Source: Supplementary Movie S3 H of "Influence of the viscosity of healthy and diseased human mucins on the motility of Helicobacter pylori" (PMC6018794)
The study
The authors track Helicobacter pylori, strain J99 wild type and a mutant of it, in broth, pig gastric mucin and mucins purified from human stomach surface, glands and one tumour. They also measure the mucins' microrheology with tracer particles.

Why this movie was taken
It is one of a set of sample videos of J99 in different media. It shows the mutant J99ΔbabAΔsabA, which lacks the adhesins BabA and SabA (these bind Lewis b and sialyl-Lewis x/a glycans on mucins), in HM3NG, a purified mucin solution (15 mg/ml) from the glands of a histologically normal human stomach. Single-panel phase contrast, 40x objective, no fluorescent marker; the imaging plane is midway between slide and coverslip, at room temperature. Filmed at 33 frames per second; printed clock 0.03 to 9.00 s. Printed scale bar 15 µm (the stated optics suggest it may be longer, so treat sizes and speeds with caution). Incubation time and pH are not given for this clip.

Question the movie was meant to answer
Do the mutant bacteria move in this mucin, and if so, how, how fast and along what kind of paths?

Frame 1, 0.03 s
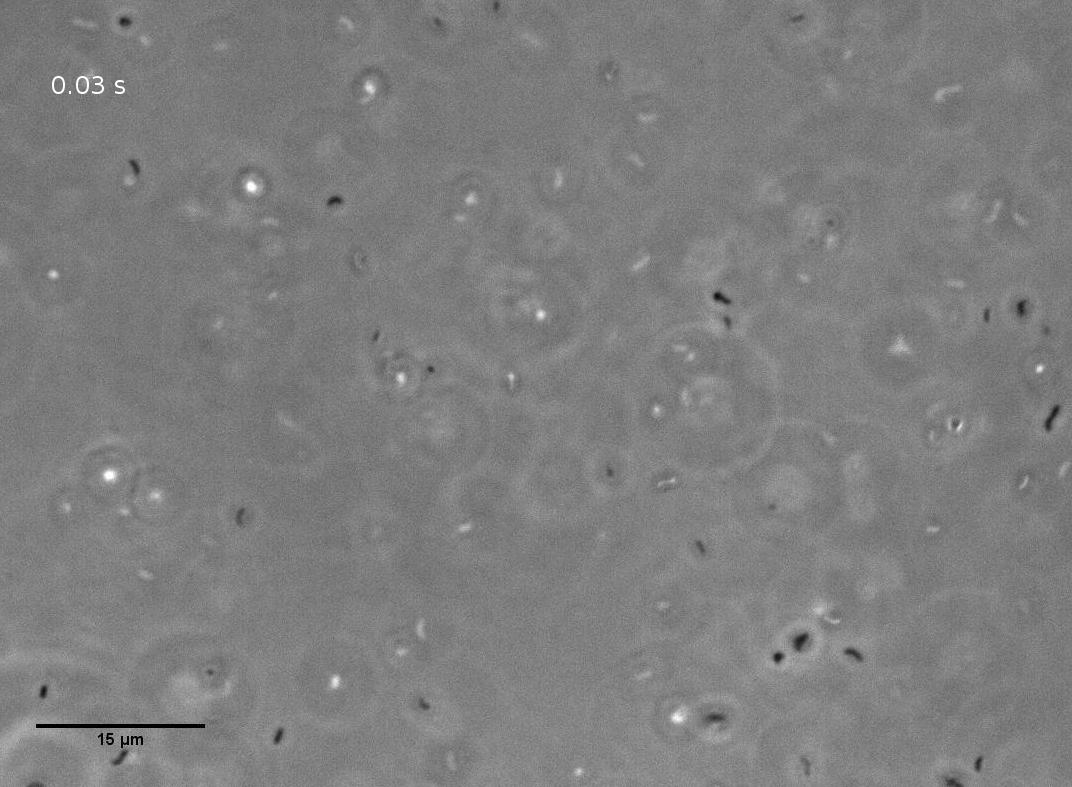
These are *Helicobacter pylori* J99 cells suspended in purified mucin from the glands of a normal human stomach, a layer dominated in vivo by MUC6. Each cell is normally a helical rod driven by a few sheathed flagella, usually at one pole, whose motors run on the proton motive force. Known swimming consists of fairly straight runs broken by reversals, when the motors switch direction. Mucin can slow a cell by viscous drag, by trapping it in a gelled network, or by binding its adhesins. Urease normally helps by raising the pH, which turns gastric mucin from gel to liquid. Because this mutant lacks BabA and SabA, their tethering to Lewis b and sialyl-Lewis x/a glycans is removed, so the movie mainly tests drag and confinement, although other adhesins could still bind.

At the start, the bacteria are mostly single, short, gently curved rods pointing in all directions, with no shared alignment that would suggest flow. They are spread through the depth of the mucin: some are sharp and dark near the focal plane, while others are bright or ringed by diffraction above or below it. A few lie close together, perhaps paired, dividing or merely overlapping. The flagella are not resolved, and one frame cannot separate swimmers from stuck or drifting cells.

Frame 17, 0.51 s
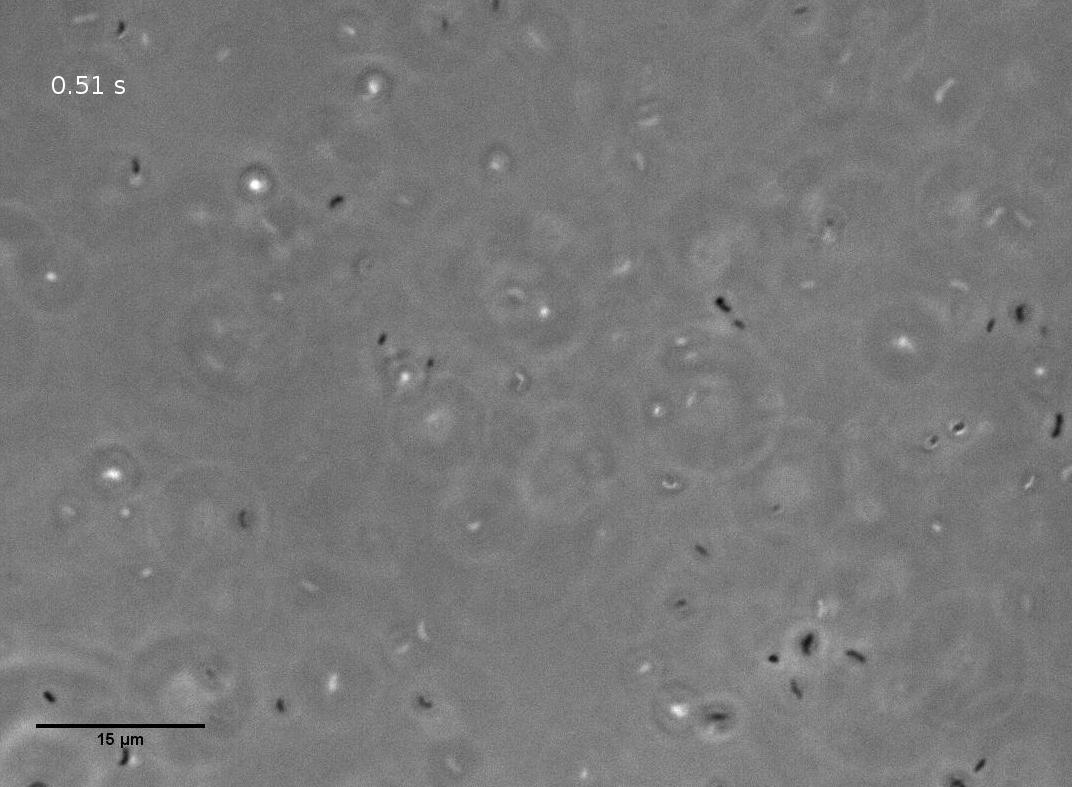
A minority of the mutants are swimming, while most neighbours stay put and only jiggle or turn. One cell in the upper middle of the field advances steadily by about 4 µm, several body widths. Others, in the upper half and beside the close pair on the right, cover roughly 4 to 7 µm before blurring out of the focal plane. By the printed scale that is about 8 to 18 µm/s in projection, so true speeds may be higher. Their headings differ and their neighbours hardly shift, so flow cannot explain the motion; flagellar thrust probably does. The tracked paths are fairly straight, and I see no clear reversal in this half-second.

Rods entering or leaving focus, such as the one appearing below the dark cluster, suggest movement in depth too. The mucin therefore lets some cells through. The stationary cells still reorient, so they are not rigidly held; idle motors, local confinement or residual adhesion could each keep them from travelling.

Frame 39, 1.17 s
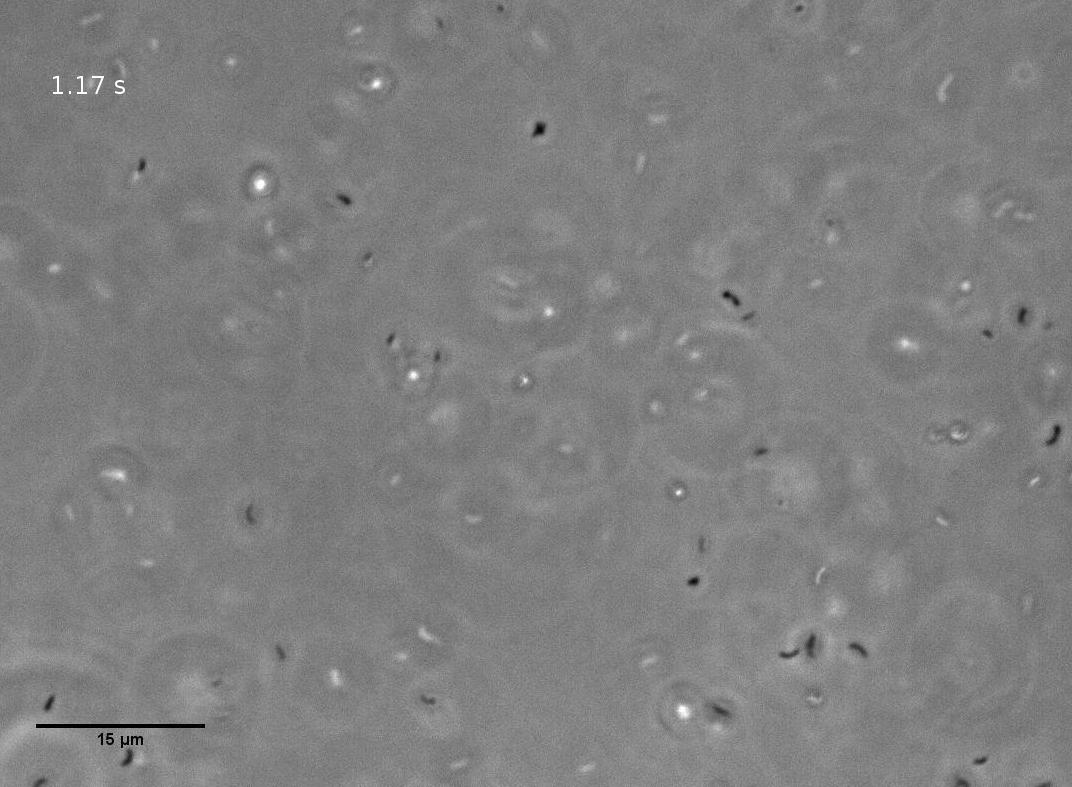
The swimming mutants keep up sustained, nearly straight runs in different directions, each at its own speed. A rod leaving the close pair on the right travels about 11 µm in 0.54 s, roughly 21 µm/s by the printed scale and faster than the earlier estimates. The upper-middle swimmer continues on its heading at about 7 µm/s while rising or sinking into focus, and a cell near the bottom left moves at a similar rate. Part of this spread may be unseen travel in depth, part differences in motor output or local mucin.

Beside the dark cluster, one rod swims up to a neighbour at about 14 µm/s, stays against it for roughly 0.2 s (0.69–0.87 s), then a rod leaves almost back along the incoming path at about 12 µm/s and crosses the focal plane, turning from dark to bright. This is probably a first reversal, with the motors switching direction. The two cells touch or overlap in projection, so an exchange of places is not excluded, but the departing rod leaves from the side where the incoming one had stopped.

Most others only rotate or wobble, with a shared drift of less than half a micrometre, far too small to explain the runs.

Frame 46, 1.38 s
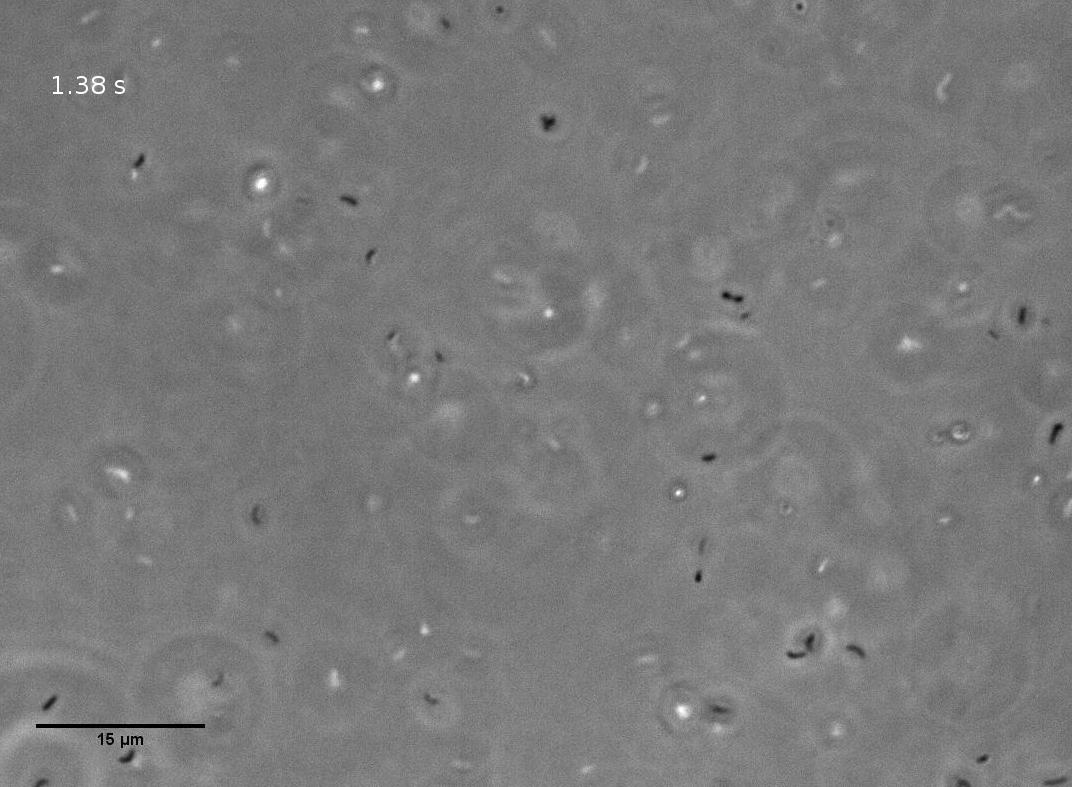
The fast mutants hold both speed and heading through the gland mucin. A rod to the right of centre covers about 4.6 µm in 0.21 s, roughly 22 µm/s by the printed scale, in nearly equal steps along an almost straight path, with no pause or reversal. Such constancy suggests steady flagellar rotation and mucin that behaves, along this path, more like a viscous fluid than a snagging gel.

Below the dark cluster, a defocused cell moves away at about 16 µm/s, while the lower-left swimmer continues at about 7 µm/s on a different heading. Speed therefore varies threefold among cells in one preparation, through motor output, unseen depth or local mucin.

The joined dark pair, probably a dividing cell, only swivels in place. Most neighbours shift by a few tenths of a micrometre, consistent with Brownian motion plus slight drift. These are free to turn but make little headway, so lacking BabA and SabA does not by itself ensure swimming.

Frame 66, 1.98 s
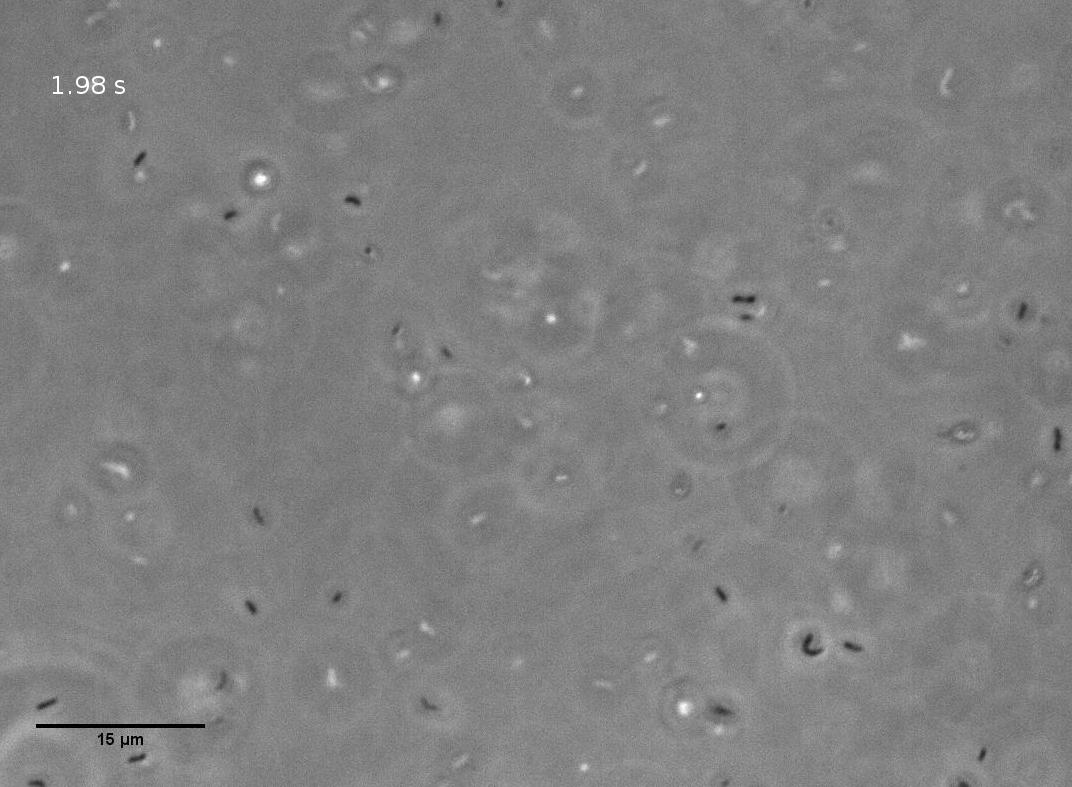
The gland mucin keeps letting the mutants swim through it in three dimensions, and one cell now clearly reverses. Below centre, a dark rod creeps toward a neighbour at about 4–5 µm/s, dims and nearly halts near 1.65 s, then sharpens and backs away along almost the same line at 11–12 µm/s. The rod can be followed in every frame and stays distinct from the neighbour, so this is best read as the flagellar motors switching direction. The departure is more than twice as fast as the approach; unseen depth may add to this, but *H. pylori* is known to swim faster in one rotation sense than the other, by about 1.5-fold on average [PMC7834020].

The fast rod right of centre extends its run by about 13 µm in 0.60 s, roughly 22 µm/s by the printed scale, with only a slight bend and no reversal. It turns from dark to bright on the way, so it leaves the focal plane, while another cell goes from bright to dark at about 9 µm/s in projection, changing depth the opposite way. Opposed depth changes on different headings argue against sinking or flow and support flagellar thrust.

A newly focused rod at lower left makes about 16 µm/s, but the nearby slower swimmer holds only 5–6 µm/s. Most other cells still just turn or jiggle.

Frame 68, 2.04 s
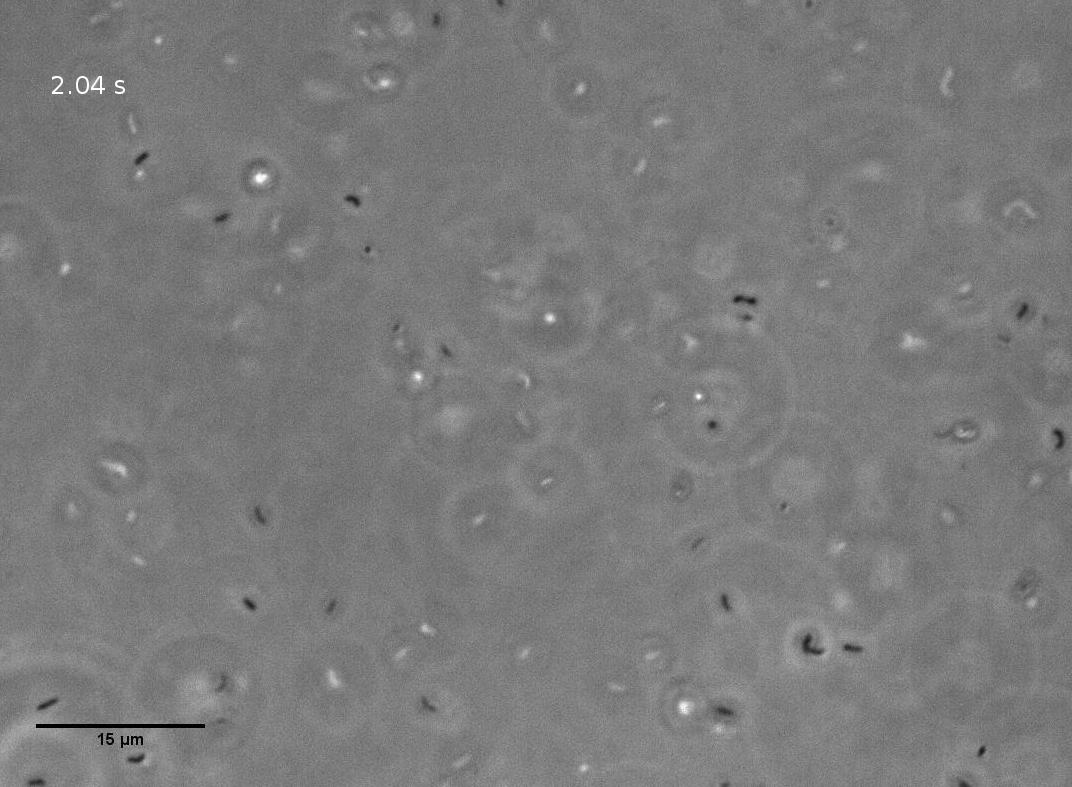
The mutants' swimming continues without visible interruption over these 0.06 s. A bright, out-of-focus rod just below centre advances about 1.3 µm, roughly 21 µm/s by the printed scale, while a dark rod below and to the right of it moves about 1 µm on another heading. At lower left, a fast rod still covers about 16 µm/s as it dims, but its neighbour makes only about 5 µm/s, so that contrast persists. These steps are too short to reveal new reversals.

The rod below the bright dot right of centre shrinks to a round spot while shifting under 1 µm, so it has probably tipped end-on and is turning into or out of the focal plane.

The rod at the right edge goes from straight to C-shaped with almost no travel. Its curved body has probably rolled about its long axis, perhaps against flagellar rotation in a cell making no headway, although tilting or thermal turning could contribute. Most other cells barely move.

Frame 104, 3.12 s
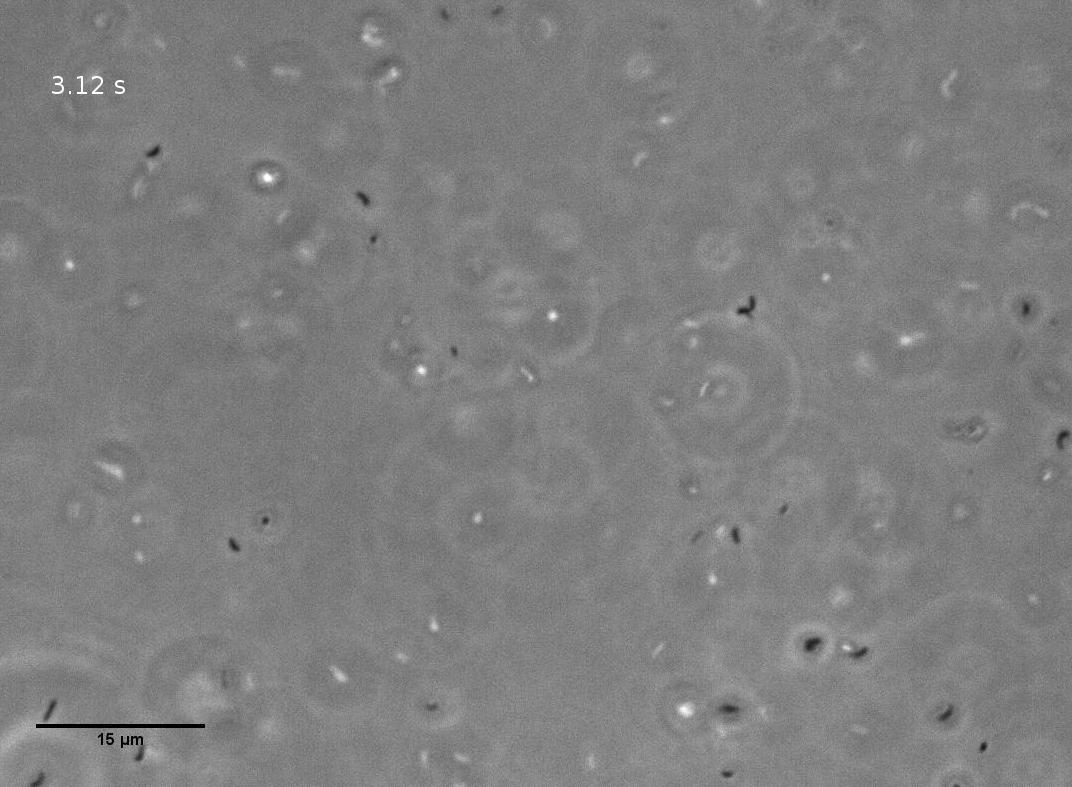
The mutants that swim do so with unbroken thrust and very different outputs. A rod at lower right comes into focus and runs about 11 µm in 0.9 s at a steady 12–13 µm/s on a gently curving path, its body swinging as it goes. Another, heading away from the ringed cell right of centre, makes about 19 µm/s over its last half second in focus, while the slow lower-left swimmer still holds only 5 µm/s. Because all three keep nearly constant pace, motor output or local drag probably sets the difference, rather than repeated sticking. None visibly reverses.

The dark cluster was at least partly overlap: one cell works loose and moves about 2–3 µm to its neighbour, slow enough for weak swimming or diffusion. The joined dark pair bends into a V, consistent with a flexible late-division junction, though a rod lying just below it may contribute by overlapping. Most other cells still only turn, with about 0.5 µm of drift.

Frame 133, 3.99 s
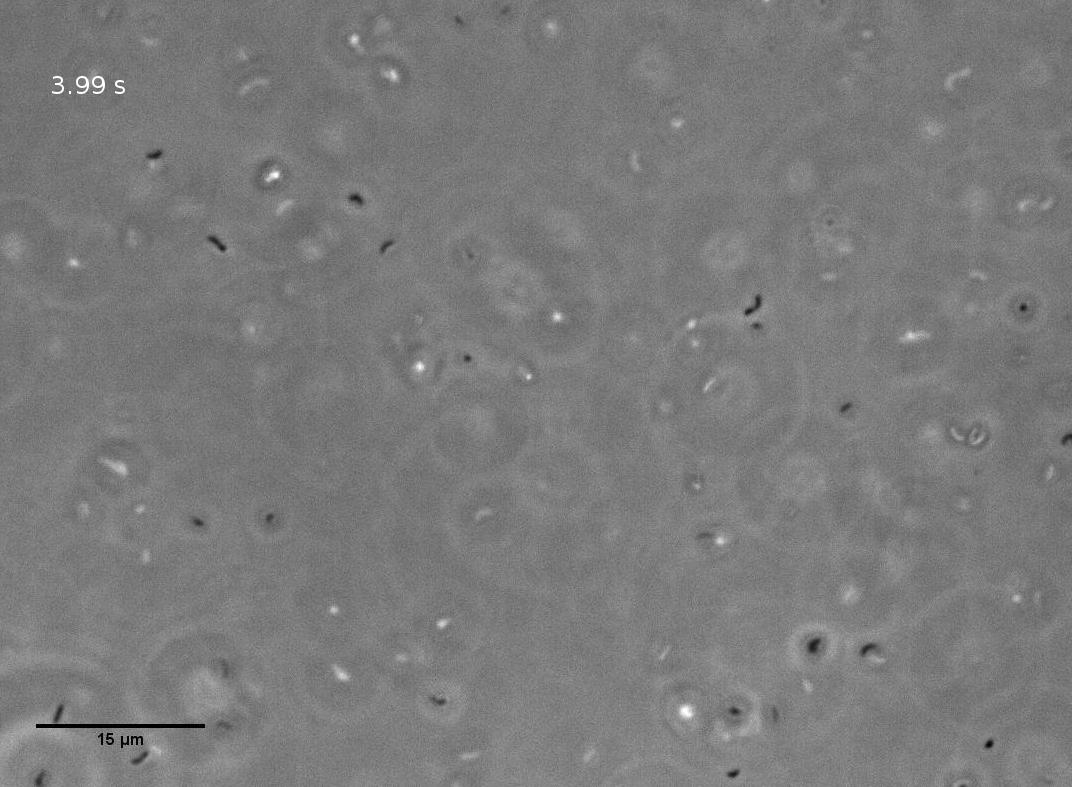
The mutants again swim in opposing directions at similar speeds, which is direct evidence for flagellar propulsion, and one reverses at full speed. A blurred swimmer approaches two stationary cells on the right at about 16–17 µm/s, turns back through nearly 180° at 3.84–3.93 s and leaves at about the same speed. It never overlaps them in projection and remains the only such cell there, so a switch in motor rotation fits better than an exchange or a collision.

From one spot right of and below centre, two rods cross this mucin on nearly opposite headings, each covering about 16 µm in 0.87 s, roughly 18 µm/s by the printed scale. One curves gently; the other keeps straight while passing from bright to dark, so it changes depth as it goes. Neither visibly pauses or reverses. A third rod sharpens beneath the upper-left stationary cell and leaves at a similar 18 µm/s, while the lower-right swimmer holds about 13 µm/s until it exits.

The slow lower-left mutant still makes only 4–5 µm/s. The joined pair opens from its V, consistent with a flexible junction or with a bent pair turning in depth, and the rod below it is now distinct. Most others merely turn.

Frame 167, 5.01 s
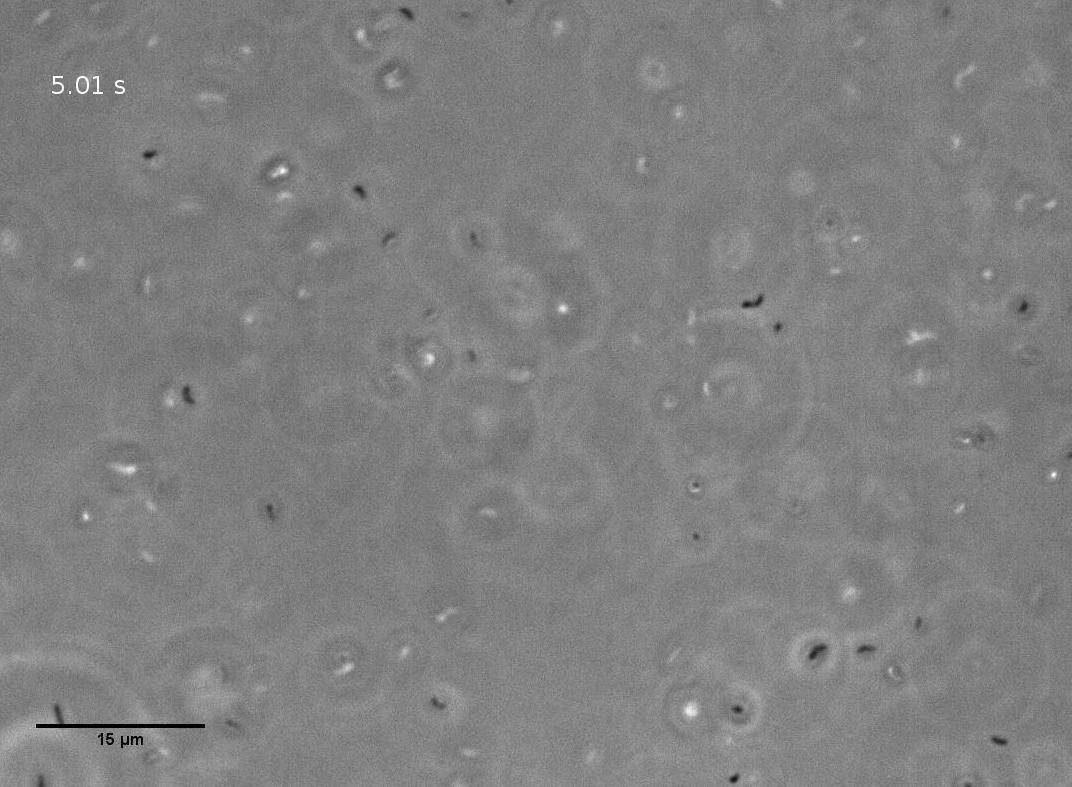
The mutants still swim through the gland mucin on long, uninterrupted runs. A rod in the upper left, sharp at 3.99 s, leaves the focal plane while covering about 20 µm in 1.02 s. Its path bends only slightly and its projected speed stays near 17–22 µm/s. It neither stalls nor reverses, so it probably has one steady direction of motor rotation and meets little snagging along this path.

A second rod comes into focus at about 18 µm/s and passes a neighbour moving the same general way at only 4–5 µm/s. The contrast within a few micrometres favours differences in motor output over bulk viscosity, though unseen depth or local mucin could contribute. By the end, another out-of-focus rod approaches it from the opposite side at roughly 20 µm/s, again ruling out flow.

The joined pair stays connected while the rod below moves about 2 µm away, confirming that rod was separate. Most other cells still turn or jiggle.

